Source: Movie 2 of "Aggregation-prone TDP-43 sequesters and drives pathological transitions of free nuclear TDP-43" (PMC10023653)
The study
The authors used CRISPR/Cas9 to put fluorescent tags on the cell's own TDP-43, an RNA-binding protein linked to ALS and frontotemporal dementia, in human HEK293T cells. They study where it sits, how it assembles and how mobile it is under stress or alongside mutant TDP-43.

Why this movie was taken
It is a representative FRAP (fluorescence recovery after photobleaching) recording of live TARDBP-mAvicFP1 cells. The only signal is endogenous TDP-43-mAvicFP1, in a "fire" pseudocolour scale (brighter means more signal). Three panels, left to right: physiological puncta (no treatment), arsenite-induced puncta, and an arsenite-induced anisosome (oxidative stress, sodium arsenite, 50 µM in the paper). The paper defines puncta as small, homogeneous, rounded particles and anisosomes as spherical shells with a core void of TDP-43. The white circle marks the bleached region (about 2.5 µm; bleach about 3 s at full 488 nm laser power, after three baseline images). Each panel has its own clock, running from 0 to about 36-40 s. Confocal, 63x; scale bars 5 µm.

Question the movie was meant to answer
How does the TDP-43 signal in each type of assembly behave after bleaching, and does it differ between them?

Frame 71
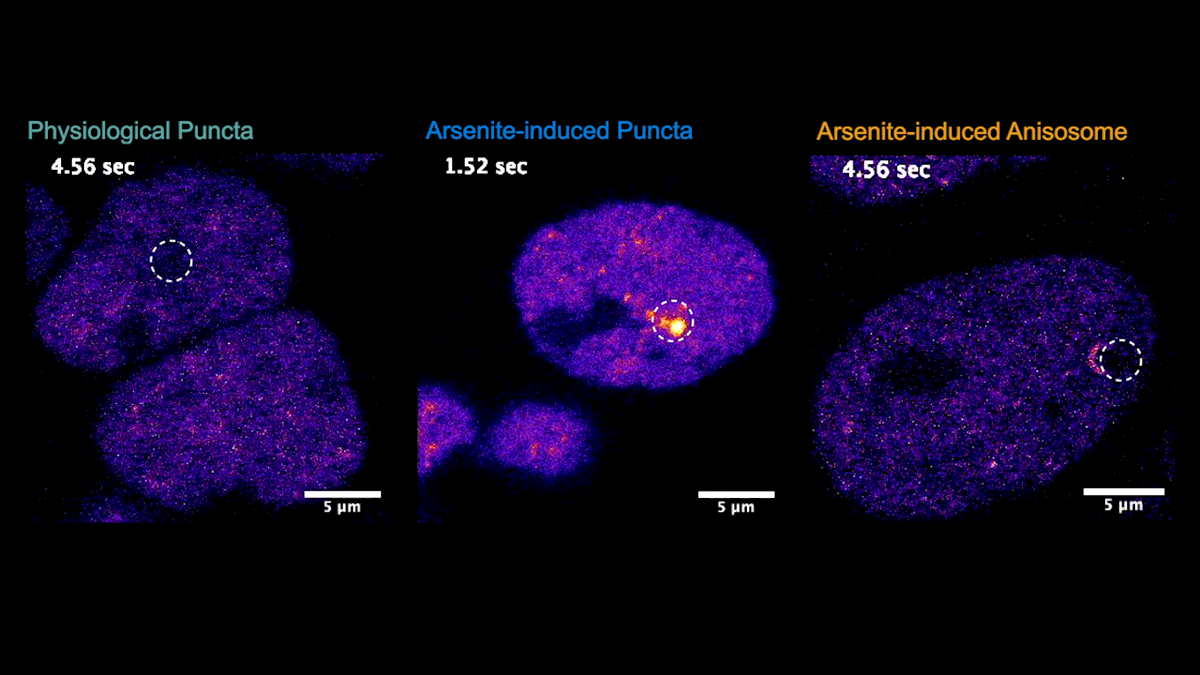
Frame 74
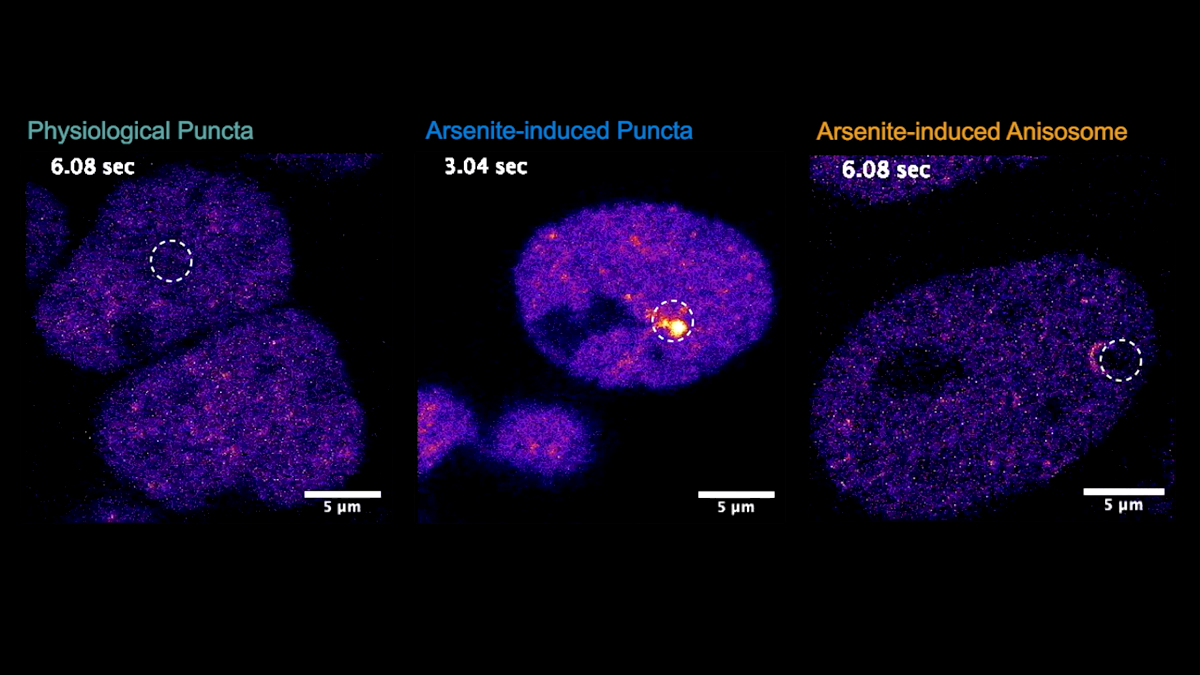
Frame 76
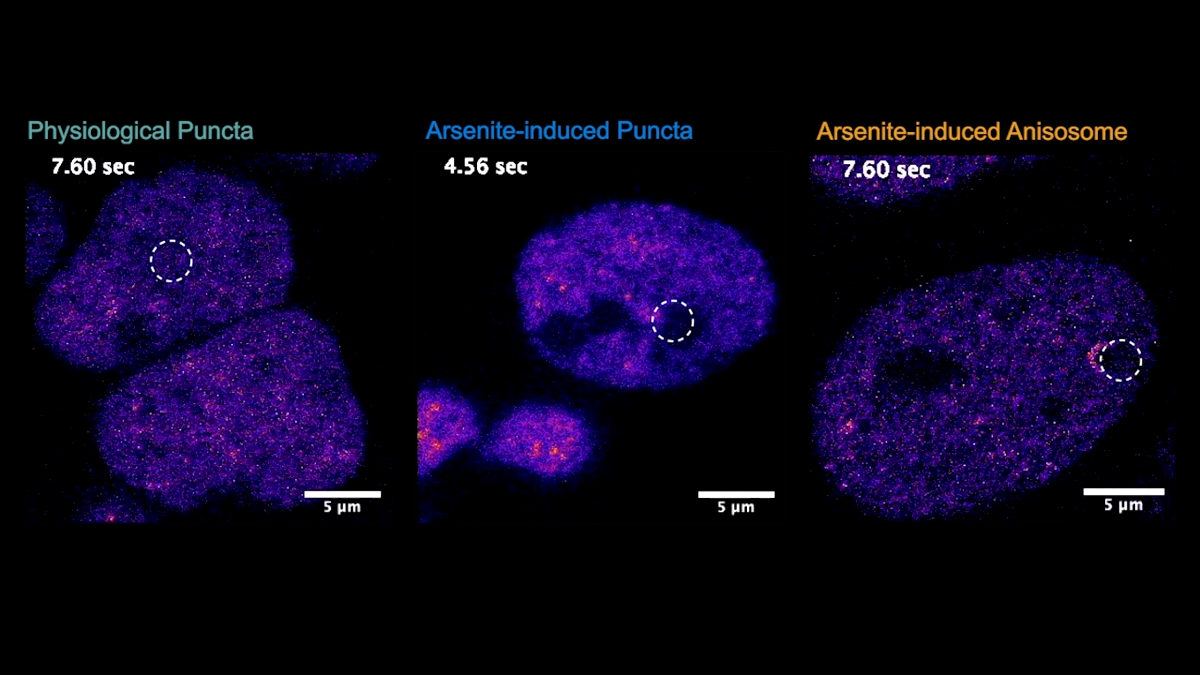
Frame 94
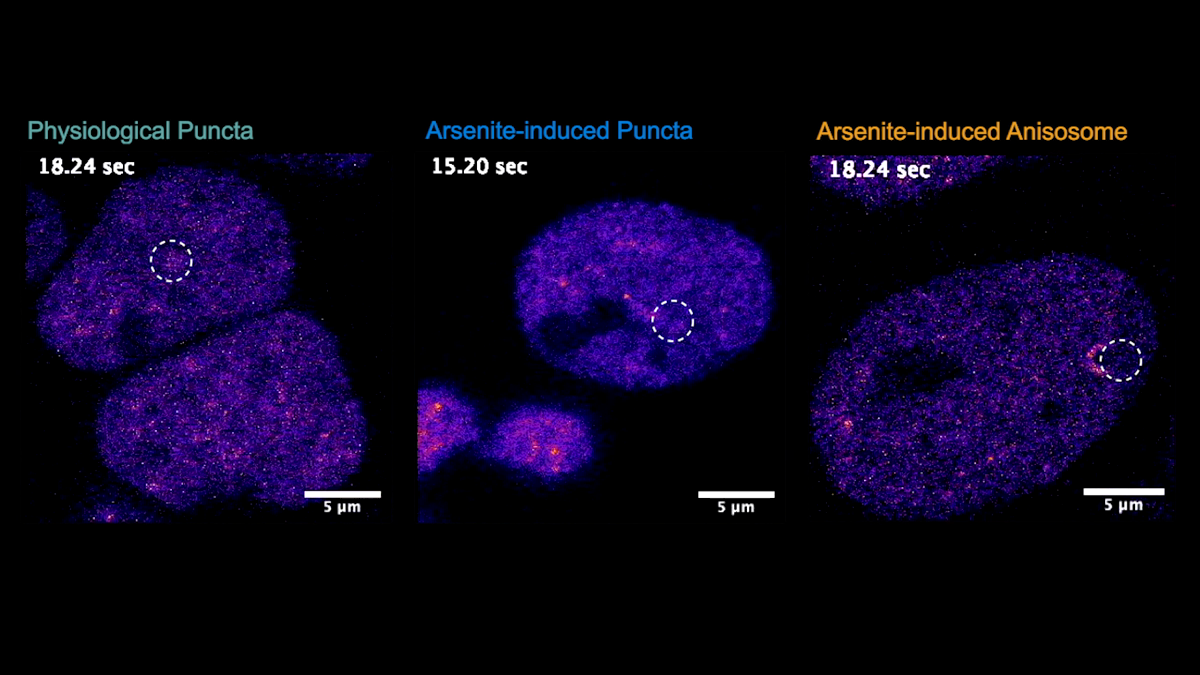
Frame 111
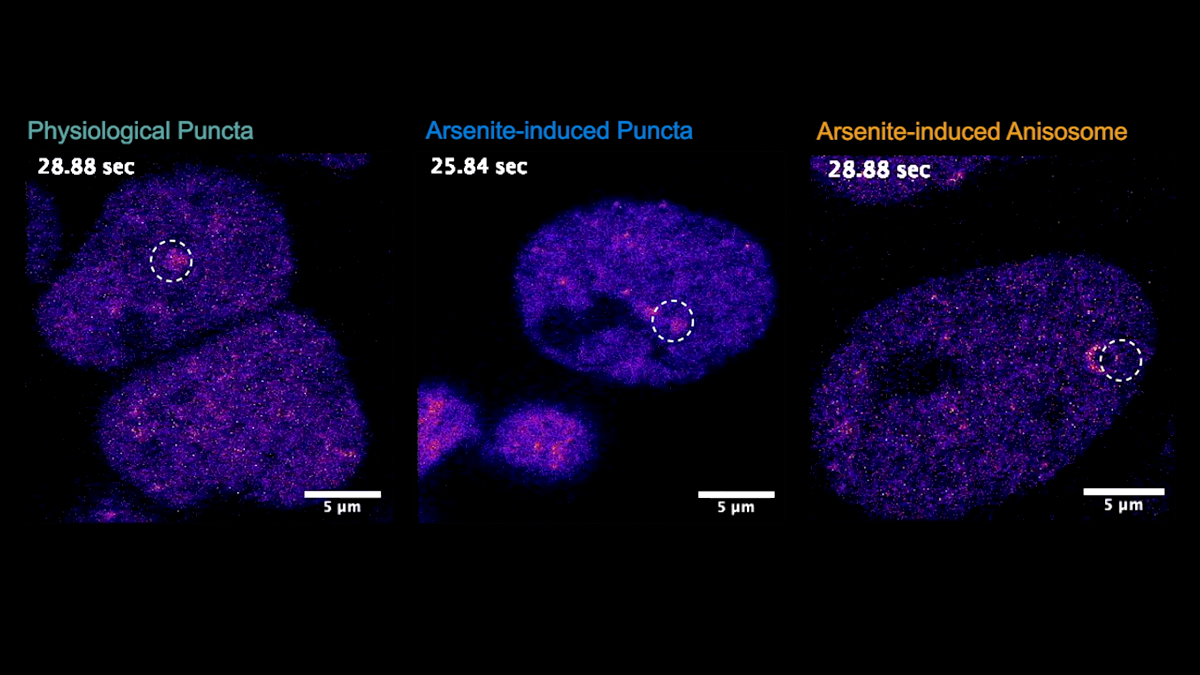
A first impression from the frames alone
Part of the anisosome shell refills faintly along its whole arc while the core stays dark and the crescent does not spread. Seen: the bleached rim looks lost in any single image. From about 18 s, over several images, a thin arc returns at the shell's position above both the core and the nearby nucleoplasm, reaching roughly a fifth of the lost display signal. It appears along the whole arc rather than advancing from the crescent's ends, and the crescent does not steadily fade. Inference: TDP-43 enters the shell mainly from the nucleoplasm, and lateral flow within the shell is slow. A shell that is open to exchange across its surface but poorly mixed along it would differ from a simple liquid rim. The arc is close to the noise, and out-of-plane shell could contribute.

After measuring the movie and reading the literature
Bleached half of one TDP-43 shell refills evenly
In the one hollow TDP-43 ball filmed with half of it bleached, the dark half slowly brightens along its whole length while the bright half shows no detectable loss over 35 s, which fits protein arriving from outside the shell, although the source was not tested directly.

The deciding tests cannot be run here: there are no raw data, z-stacks, nucleoplasm bleach or second usable cell. What follows is 1 of 1 anisosome over 35 s.

Anisosomes are hollow balls of TDP-43 in the nucleus. The bleach circle covered half of this shell, so the movie contains an accidental half-bleach test: does the dark half refill from the bright half or from elsewhere?

Seen: the bleached arc rises steadily from 9.3 to 23.0 display units. It is a rim at the old shell radius, brighter than core and nucleoplasm, and 500 arcs of the same shape elsewhere in the nucleus never reached half its contrast. The first reader was right about the arc, but it begins straight after the bleach and amounts to 11.5-14% of the lost signal, not a fifth. The core also brightens a little.

The gain is even along the arc, 13-19 units per bin. Over 35 s the bleached half gains 17.6±1.7 and the unbleached half +1.7±3.6, so the imaged rim gains signal overall. Flow along the rim cannot do that. A ring model fits as well with exchange alone as with added diffusion, and far worse with diffusion alone; bootstrapping puts diffusion below about 0.0015 µm²/s, and the fit recovers slow-to-moderate diffusion when it is injected.

Three results weaken the claim. The bleached half on its own hardly separates the models, so the limit depends on the steady crescent. Simple exchange back to the original brightness predicts that the crescent should rise by about 10 units, which is not seen (1.5±4.5), so an immobile part, a depleted pool or two populations must be added. And the crescent lost half its signal during the bleach: a bleach halo can explain this, but so could a fast fraction. Out-of-plane shell and supply through the core remain open. The nucleoplasm as source is inference.

The paper says that anisosomes exchange or recruit TDP-43 slowly. Its Fig 4m shows what appears to be this shell nearly closed by 120 s, the left side still brighter, so the arc is real and already shown. The paper plots one region average; I found no comparison of the two halves. A later preprint shows exchange with the nucleoplasm in mutant anisosomes by reverse FRAP, and the half-bleach logic is established. What remains new is small: no detectable lateral supply in one endogenous, stress-induced shell. The original anisosome paper could not be read. Half-shell and whole-shell bleaches with z-stacks, in many cells over minutes, would decide it.

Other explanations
(a) Lateral flow from the crescent as main source over 35 s: about 8%; disfavoured by the net gain and the fits, but not by the bleached-half profile alone. A fast-mixing fraction bleached entirely during the 3 s pulse is not excluded; the crescent halved then. Movie 3's inclusion, which hardly recovers, has a wide graded loss outside its circle, so a bleach halo could also explain it (different dye and laser).
(b) Out-of-plane unbleached shell, rotation or focus: about 15%. It could give an even gain with a steady crescent. Rim shape, radius and crescent direction (within about 9°, no trend) argue against it; no z-data test it.
(c) Crescent blur, compression or display artefact: about 3% (pseudo-arc control; arc also visible in Fig 4m).
(d) Supply through the core, or release from the crescent and local rebinding: about 14%. The core brightens, and one-for-one replacement in the crescent would hide its loss.

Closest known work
Nearest: PMC13081914 (opened in passages): 2KQ anisosomes bleached in part or whole; recovery attributed to the nucleoplasm, supported by reverse FRAP. Same: shell open to nucleoplasm. Left as new: comparing the two halves of one shell, in endogenous arsenite-induced TDP-43, with no detectable lateral supply.
PMC12688062 (opened in passages): boxed areas of yeast TDP-43 shells recover rapidly, 'highly mobile within the shells'; source not separated in the passages read, and their reading points the other way for lateral motion.
PMC9758202 (opened in passages): half-bleach test; a dip of the unbleached half marks preferential internal mixing. Same logic, not anisosomes in the passages read.
PMC11465050 (opened in passages): hollow poly-PR condensates, low recovery after full bleach.
PMC11668305 (opened in passages): review, anisosome shell dense but dynamic.
PMC8286096 (Yu 2021, original anisosome paper): tried, not readable; it may already contain this.

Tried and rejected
Moving front from the tips: not seen. Noise: rejected by 500 pseudo-arcs. Crescent rotation: no trend. Lateral-only model: rejected on the full ring and without edge bins, but not decisively on the bleached half alone. Simple uniform exchange to the pre-bleach level: fits worse and overpredicts the crescent. Repeat in Movie 3: defeated by geometry, masking and drift. Searches for half-bleached TDP-43 shells: no such comparison found.

